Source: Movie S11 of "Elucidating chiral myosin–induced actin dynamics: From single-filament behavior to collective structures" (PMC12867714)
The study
The authors use purified proteins, not cells. The motor domain of myosin XI from the alga Chara corallina is fixed on a glass surface, and actin filaments (chicken skeletal muscle actin) are driven over it with ATP. They examine how single filaments move and how filaments organise at high density.

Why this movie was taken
It looks inside fully formed ring-shaped assemblies of actin filaments. Filaments, mostly unlabelled (initial actin 2.4 µM), were bound to the myosin surface without ATP, unbound ones were washed away, and ATP was added. Only a very small amount of phalloidin-labelled fluorescent actin (2.4 nM) was included so that single filaments can be told apart; bright streaks are labelled filaments, and most actin is invisible. Single greyscale fluorescence panel after a title card. A clock is printed at top right; its zero point is not stated. Played at 2× speed. Scale bar 10 µm.

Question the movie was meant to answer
How do individual filaments move within a ring, in terms of path and direction, and does this change over time?

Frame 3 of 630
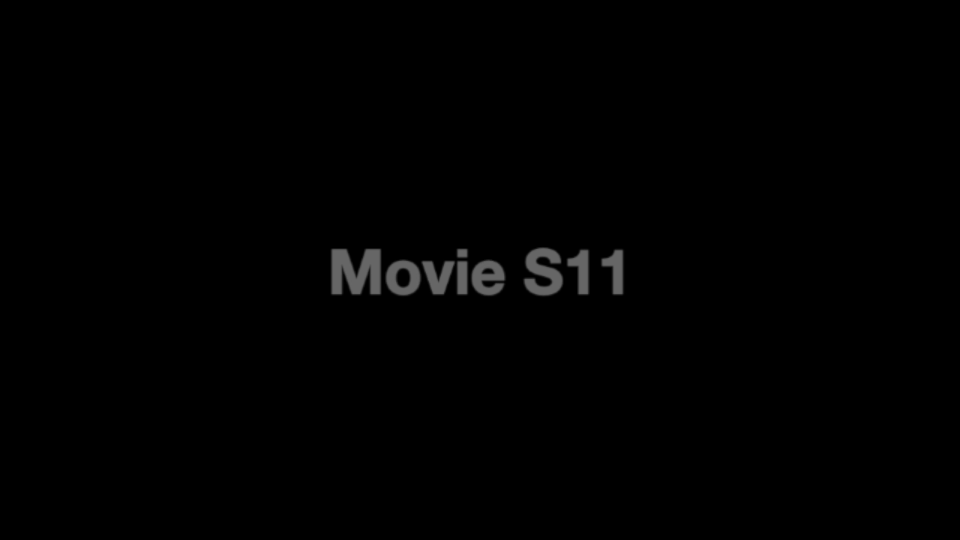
The system is a stripped-down actomyosin layer: motor domains of Chara myosin XI fixed to glass, with a dense population of actin filaments lying on them. In the living alga, this myosin drives very fast cytoplasmic streaming by walking along anchored actin cables. Here the geometry is inverted. Each head binds actin, swings as it releases phosphate and ADP, then lets go when it binds fresh ATP, so the fixed heads push the filaments along. Because myosin XI steps toward the barbed end, each filament should glide with its pointed end leading, and its direction of travel therefore reports its polarity.

Without ATP the heads hold actin in rigor; adding ATP turns that bound layer into a moving crowd, in which collisions and any built-in tendency to curve could gather filaments into rings. With roughly one labelled filament per thousand (2.4 nM in 2.4 µM, before washing), the streaks act as tracers inside a mostly invisible ring. They can show whether filaments follow the whole circumference, whether neighbours circulate the same way or in opposite directions, and whether this changes with time.

Only the title card is visible so far, so no filament, ring or motion can yet be judged.

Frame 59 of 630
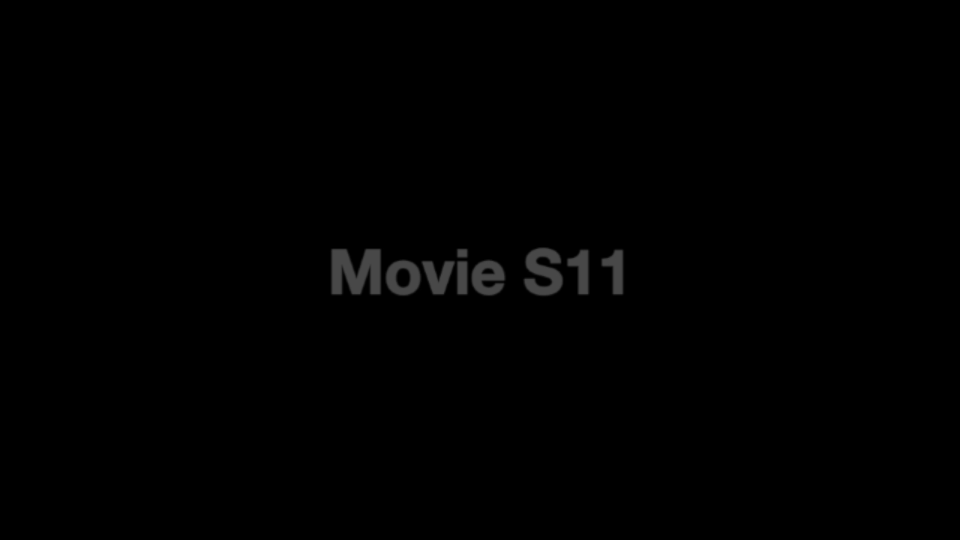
The actin and myosin have not come into view yet: only the title card has been shown, and it is now fading, so this interval says nothing about how filaments move in the rings.

When the recording starts, the rings should already be fully formed, so it can address how a ring is maintained but not how it first assembled. A labelled filament that keeps circling would mean the myosin heads are still turning over ATP and the filament stays on a curved path. If tracers in one ring all circulate the same way, the filaments there probably share one polarity; if they pass each other in opposite directions, the ring is of mixed polarity. A tracer that reverses along its own length would be hard to explain with a one-way motor, so a change in direction would more likely need the filament to turn around or leave and rejoin.

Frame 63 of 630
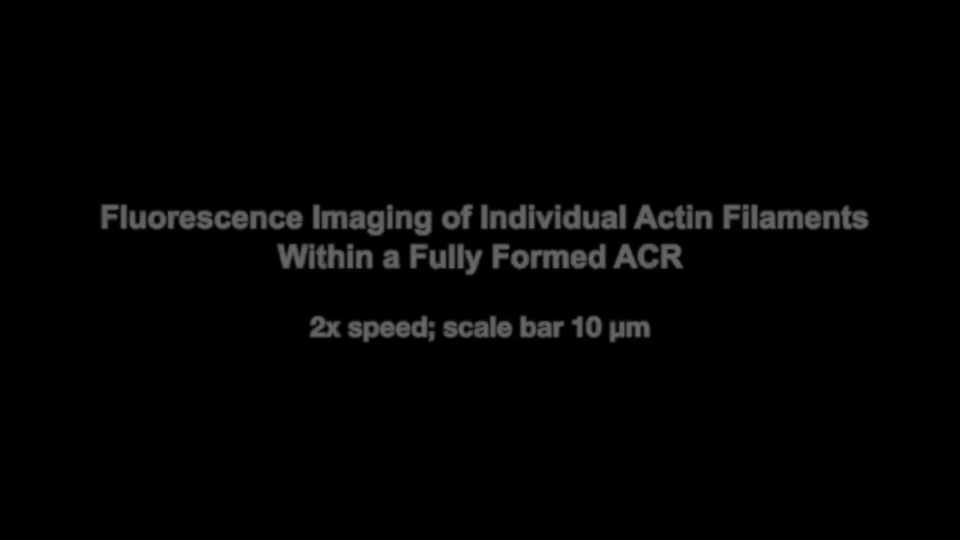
The actin filaments and myosin heads are still out of view: a second title card is coming up, so nothing about filament movement can be judged yet. The card says the filaments will be shown inside a fully formed ACR, which the captions of this paper's other movies spell out as an actin chiral ring. The name implies that such rings have a preferred sense of rotation, which the sparse tracers here should be able to test filament by filament.

A finished ring need not be a static one. With the heads still spending ATP, it would persist only if its filaments keep following the curve, or if filaments that leave are balanced by others that join. The sparse labelled filaments can separate these cases: long-lived tracers making repeated laps would point to stable membership, whereas tracers entering and leaving would point to exchange. A tracer that vanishes needs caution, since bleaching or breakage could look like departure. Because playback is at twice real speed, gliding speeds should be taken from the on-screen clock.

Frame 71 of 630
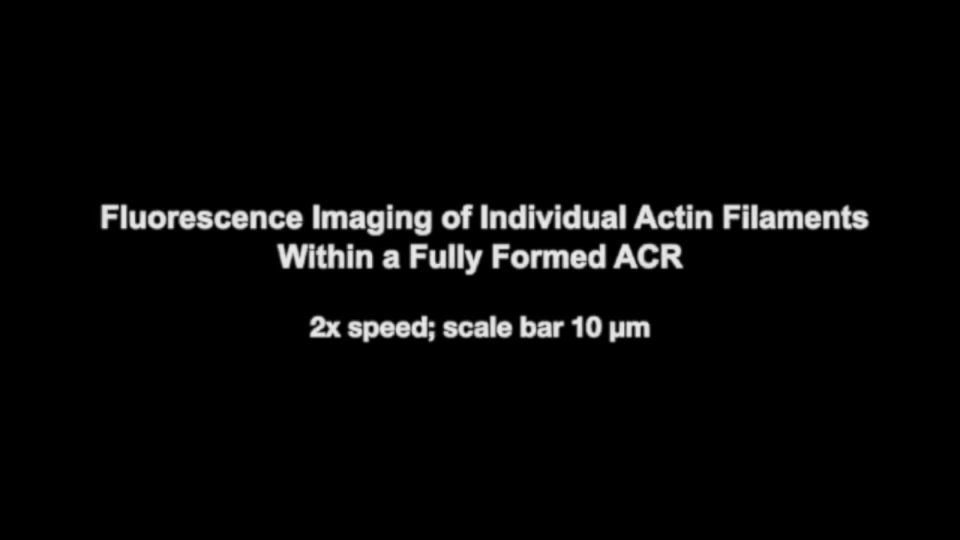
The actin filaments and myosin heads are still hidden behind the title card, which has only brightened, so this interval adds no evidence about path, direction or change over time.

One point matters for reading the ring when it appears. Actin filaments are semi-flexible, with a persistence length of roughly 10-20 µm in other work, so a filament held on a tight curve stores bending energy and would tend to straighten if freed. A labelled filament that keeps to a tight curve would therefore suggest that something bends it continually, probably the pushing heads, its crowded neighbours, or both. The tracers alone may not separate these, because most neighbouring filaments are unlabelled.

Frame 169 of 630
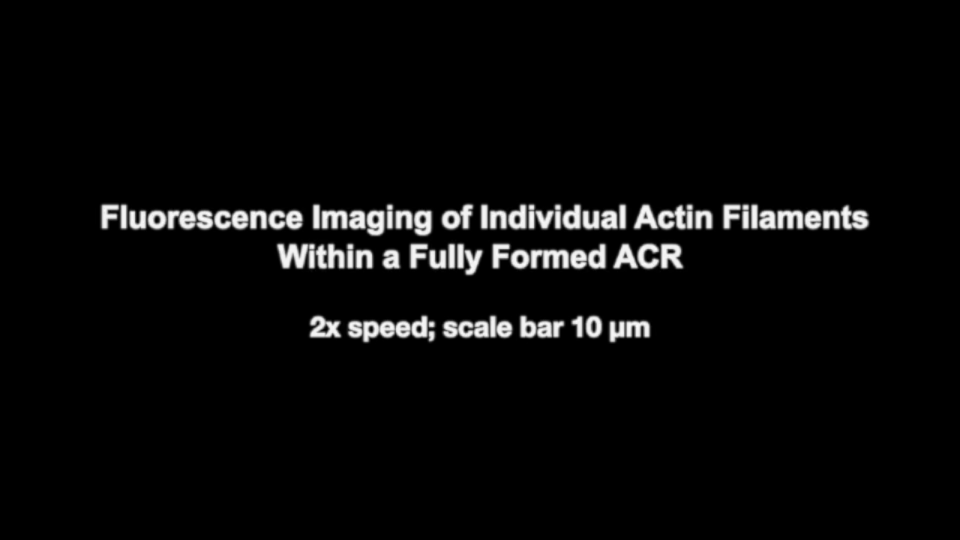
The ring's actin filaments and myosin heads remain out of view behind the title card, which has held and is just beginning to dim, so nothing yet bears on the filaments' path, direction or change over time.

Speed will be worth reading alongside direction once tracers appear. Chara myosin XI belongs to the fastest known class of myosin, with about 20 µm/s estimated for the full-length Chara corallina motor, but the surface here carries only its motor domain. Without the light-chain-binding neck the lever arm is short, and motor-domain constructs of this kind move actin at only a few micrometres per second in other work (PMC8872768). At that pace a filament would need roughly ten seconds or more to lap a ring a few tens of micrometres around. Tracers circulating much more slowly would suggest drag from crowded neighbours or heads still holding in rigor, though a slower motor preparation could look the same.

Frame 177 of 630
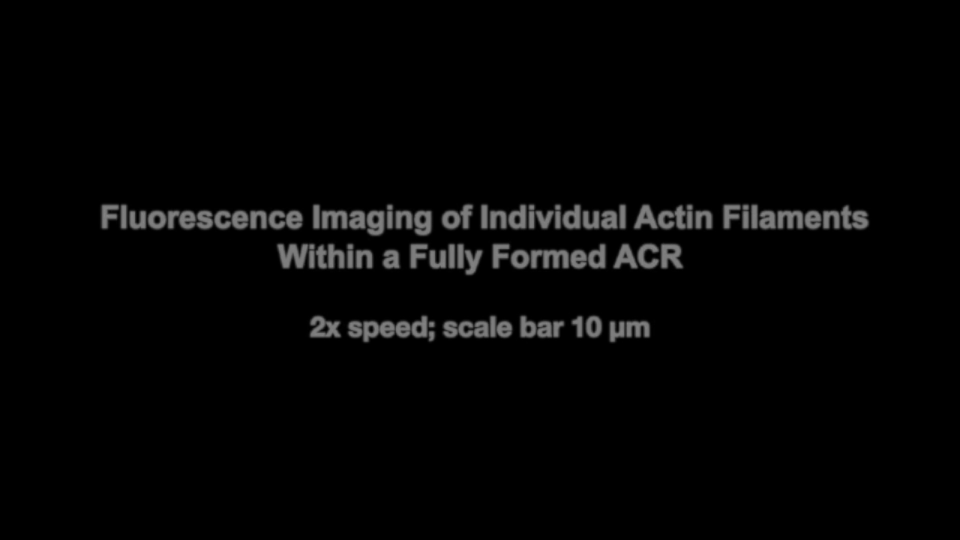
The ring's actin filaments and myosin heads are still out of view, because the title card is only fading out, so this interval adds nothing on path, direction or change over time.

One property of the tracers will help once they appear. Phalloidin locks neighbouring actin subunits together and strongly slows their loss from filament ends, so a labelled filament should move by being pushed along whole by the myosin heads. Treadmilling, in which subunits join one end and leave the other, is unlikely to contribute, and in other work it is in any case far slower than myosin XI-driven gliding. A tracer that shortens would therefore more likely have been broken, perhaps by heads pulling on a bent or crowded filament, than have depolymerised, although bleaching or part of it lifting off the surface could look similar.

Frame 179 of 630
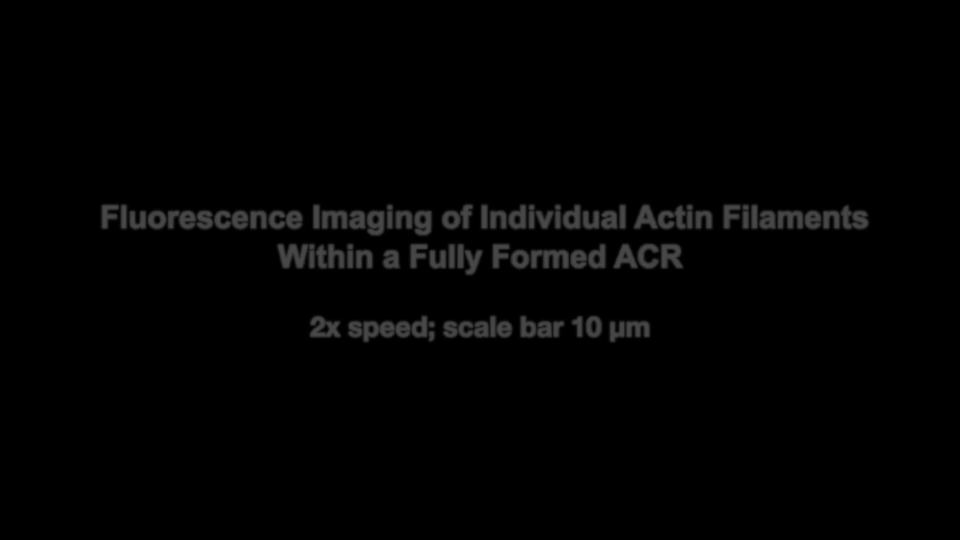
The actin filaments and myosin heads are still out of view while the last of the title card fades, so the system shows no change here and the filaments' path, direction and persistence remain untested.

One further point will matter once tracers appear. The motor domains are fixed to the glass, so the surface itself probably has no preferred direction: heads attached by a flexible link can usually swivel to engage a filament of either polarity, as known from other gliding assays. If the tracers do share one direction of circulation, that order would more likely come from the filaments themselves, through collisions or an inherent bias in how they curve, than from a pattern in the myosin layer. A single ring could not separate those two sources, because its handedness might be chance.

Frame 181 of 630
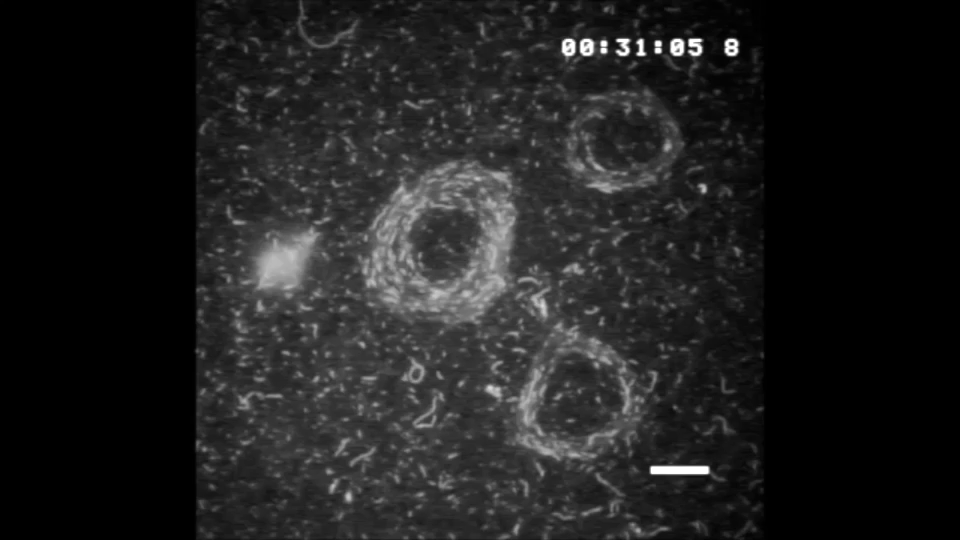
The actin has gathered into three separate rings, the largest about 25 µm across with a band 6-7 µm wide. Labelled filaments are much denser in the bands than outside. If they sample the unlabelled actin fairly, most rings' filaments are concentrated there. Within the bands the streaks lie mostly along the circumference, while those outside point in many directions. This suggests that crowding and alignment go together, probably through collisions between gliding filaments.

Most tracers are only about 1-3 µm long, far shorter than the circumference, so each ring is a collective of many filaments. Bending such short filaments to a radius of roughly 6-13 µm costs little energy, which weakens my earlier emphasis on stored bending. A few longer filaments outside are curled into tight loops, showing that stronger bending also occurs.

Tangential alignment gives the likely path but not polarity; direction needs successive frames.

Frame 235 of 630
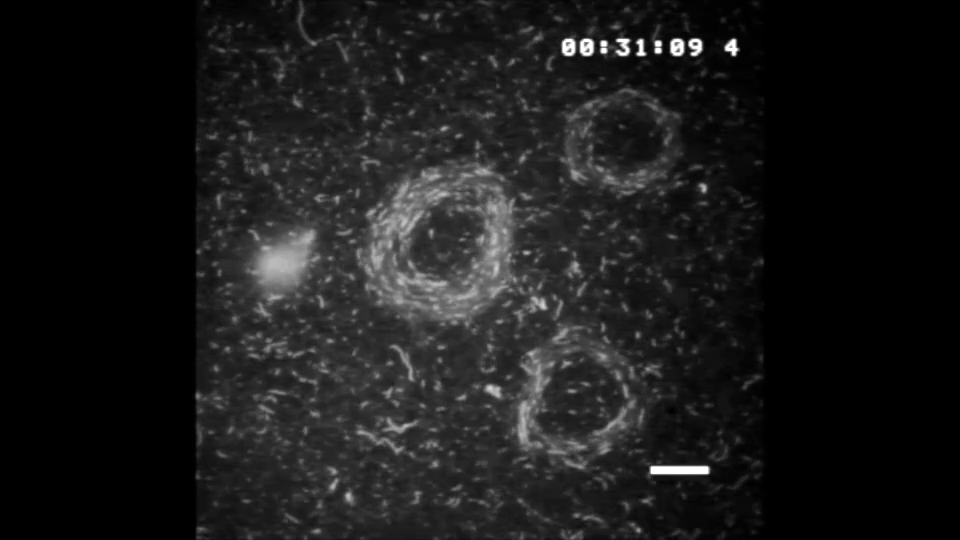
All three rings circulate clockwise as viewed while staying in place. Over 3.6 s on the clock, the short tracers in each band glide along the circumference at about 1.6 µm/s, covering 5-6 µm. Because myosin XI drives actin pointed end first, most filaments in a band must share one polarity. The order is not perfect: nearly all moving tracers in the large ring run clockwise, but roughly one in eight in the two smaller rings runs the other way through the same crowd.

Outside the rings, a filament curled into a loop of roughly 1.5 µm radius keeps that shape for over a second, then opens into a wavy, nearly straight filament. Probably its leading end was steered off the loop and the body followed, helped by release of bending energy. Tight curling can therefore be temporary for a lone filament, while the collective rings outlast it.

The lower ring is less fixed in shape: its wall facing the opened loop becomes kinked inward, and some tracers lie in its cavity. Collisions or uneven filament flow could locally bend the band without breaking it up.

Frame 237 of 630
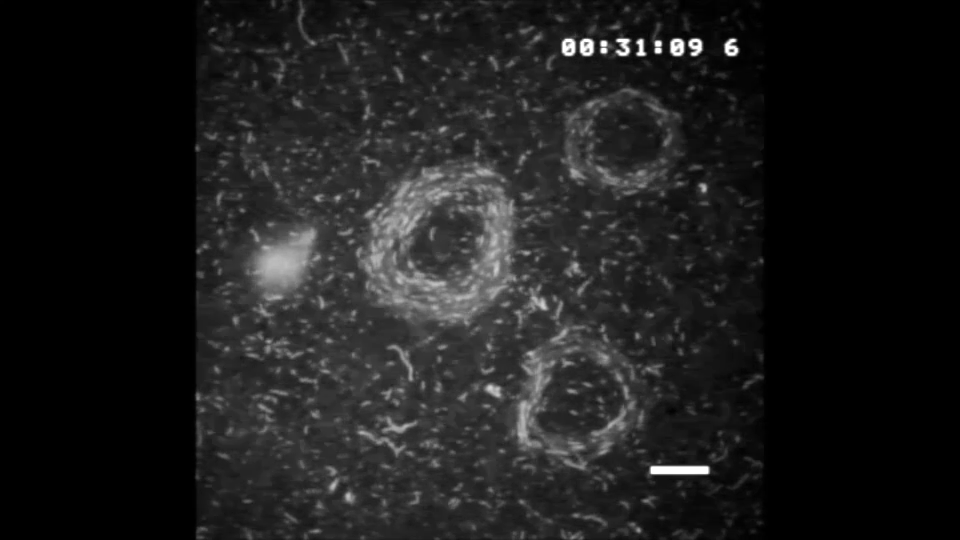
The myosin heads move the filaments only a fraction of a micrometre over this 0.2 s on the clock, but the movement is in the same sense: the tracer pattern in each of the three bands advances clockwise by about 0.2 µm, as expected at the 1.6 µm/s already seen. All three bands keep their outline and tangential alignment, and the lower ring keeps its inward kink, so that bend lasts longer than a momentary jostle.

Labelled filaments outside the rings, including the one that uncurled and the wavy pair below it, also shift by no more than about 0.3 µm, so they glide at a similar slow pace rather than racing past a jammed ring. That is somewhat below the few µm/s reported for comparable motor-domain constructs without a neck (PMC8872768). Crowding, or heads holding back their neighbours, could cause the difference, as could temperature or the motor preparation. A lap of the largest ring would take about 40 s.

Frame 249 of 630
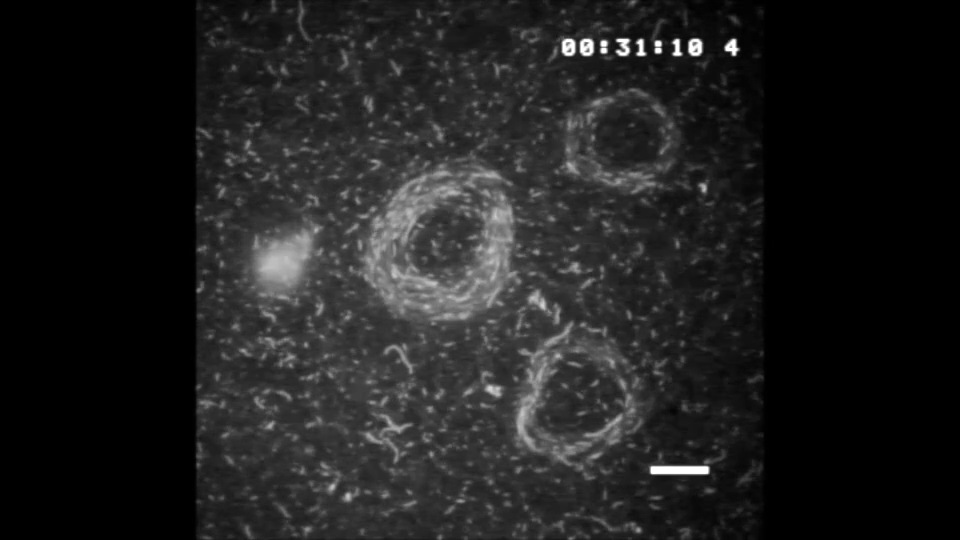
The three rings keep turning clockwise: over 0.8 s on the clock, the tracers in each band advance about 1.2-1.3 µm along the circumference. Most filaments thus hold one heading inside the crowd, with a minority passing the other way.

The filament that uncurled earlier gives a single-filament polarity reading. The end nearer the large ring turns into a hook while the opposite end draws up along the same path, so the filament is gliding hook-first and that should be its pointed end. It advances roughly 1.5-2 µm, close to the speed in the bands. Its hook turns counterclockwise, so a lone filament can curve against the sense of the rings. This could reflect steering of the tip by the heads, or a collision with unlabelled actin.

In the lower ring, a labelled strand on the side facing the large ring becomes more distinct and projects outward. It may be a filament leaving or joining, but its direction is not yet clear.

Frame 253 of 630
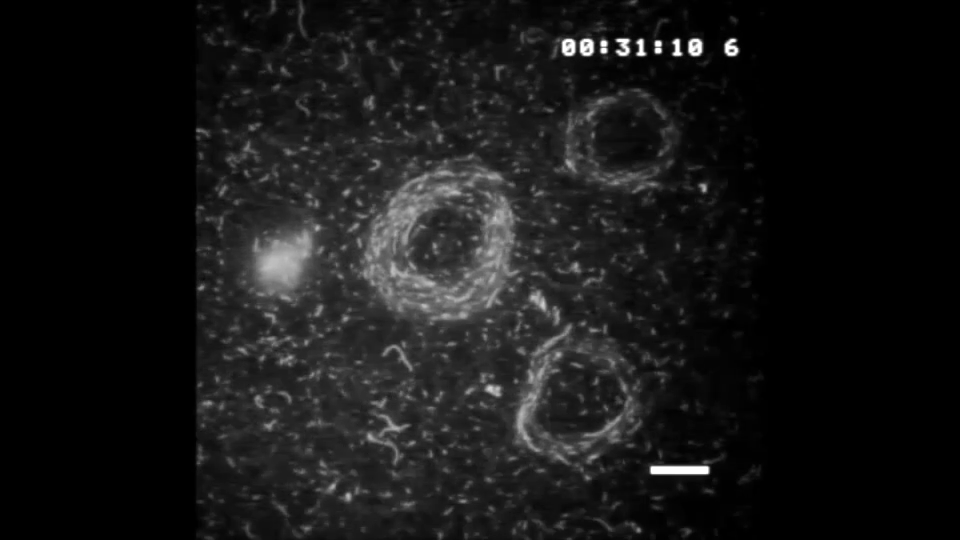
The rings continue clockwise and keep their arrangement over this 0.2 s on the clock, with the band tracers advancing about 0.2-0.3 µm. The loss of tracers beyond the two smaller rings should not be read as filaments detaching or depolymerising: the whole field darkens together by a similar amount, which pushes the already dim edge below visibility. Tracer counts on that side cannot report actin density for now.

The recently uncurled filament keeps its hook, with at most a few tenths of a micrometre of advance, as expected at this pace. On the lower ring, the projecting strand now reads as continuous with the tangential filaments of the adjoining wall, and its outer end draws in by about 0.3-0.4 µm. That is the first sign that it is gliding into the band rather than out of it. Its heading along that wall is counterclockwise, against the main flow.

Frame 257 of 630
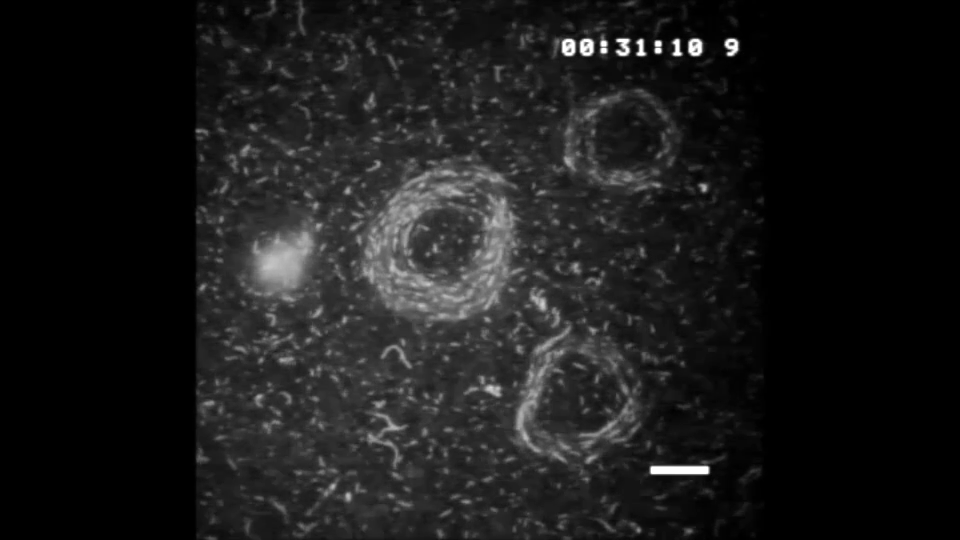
The rings keep their shape, place and clockwise flow over this 0.3 s on the clock, with band tracers advancing about 0.2-0.3 µm along the circumference.

The hooked filament outside the large ring shows motor work on one filament: the limb beyond its bend lengthens slightly while the trailing end draws up by a few tenths of a micrometre. This supports the hook as the leading, pointed end and fits a speed near 1.6 µm/s. The curve is thus being extended by gliding, probably because the heads keep steering the tip or unlabelled neighbours deflect it.

The strand on the lower ring keeps drawing its outer end in by another few tenths of a micrometre while its body stays against the wall. It is therefore joining, but counterclockwise as viewed, against most filaments there. A filament can evidently run along the outer edge of a ring with the opposite polarity, at least for a while.

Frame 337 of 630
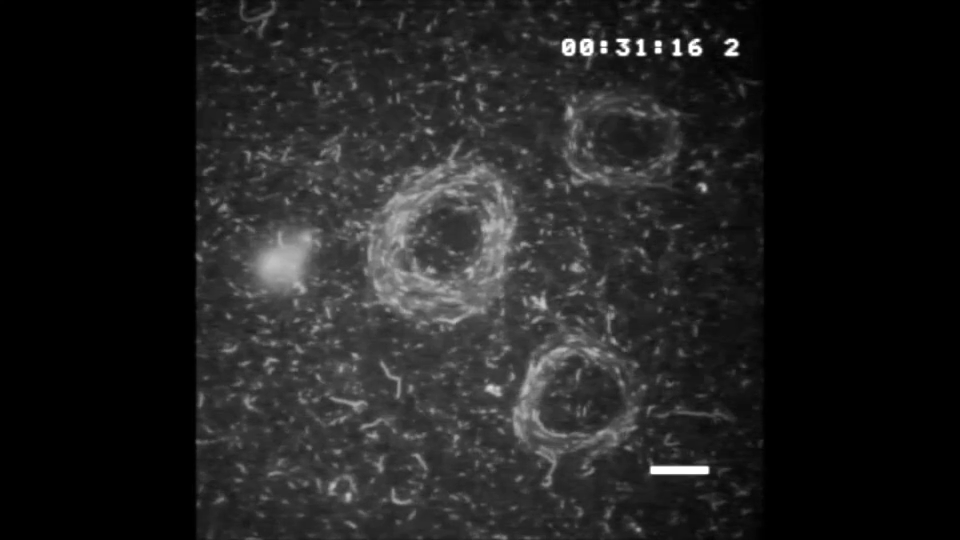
The rings keep circulating clockwise at about 1.5-1.6 µm/s over these 5.3 s on the clock, while the lower ring sheds a filament of the opposite polarity. A long filament slides counterclockwise down its outer wall, against the flow, then runs straight on where the wall curves, so that its hooked front ends up outside the band. Filaments that oppose the stream may thus be less well held and lost from its edge, probably because most collisions there work against them.

The lower ring loses its inward kink, becomes somewhat triangular and then rounder, as the strand projecting on the side facing the large ring glides fully into the wall. On the far side, another long filament comes into view and glides toward the ring. The upper ring becomes flatter, probably because filament flow or crowding bends its wall.

Between the large and lower rings, the hooked filament slides its whole body round the bend and ends as a nearly straight filament heading roughly opposite to its former course. The end I called pointed stays in front. Its tail travels about 7-8 µm, or 1.4-1.6 µm/s, so gliding outside the rings is one-way and as fast as in the bands.

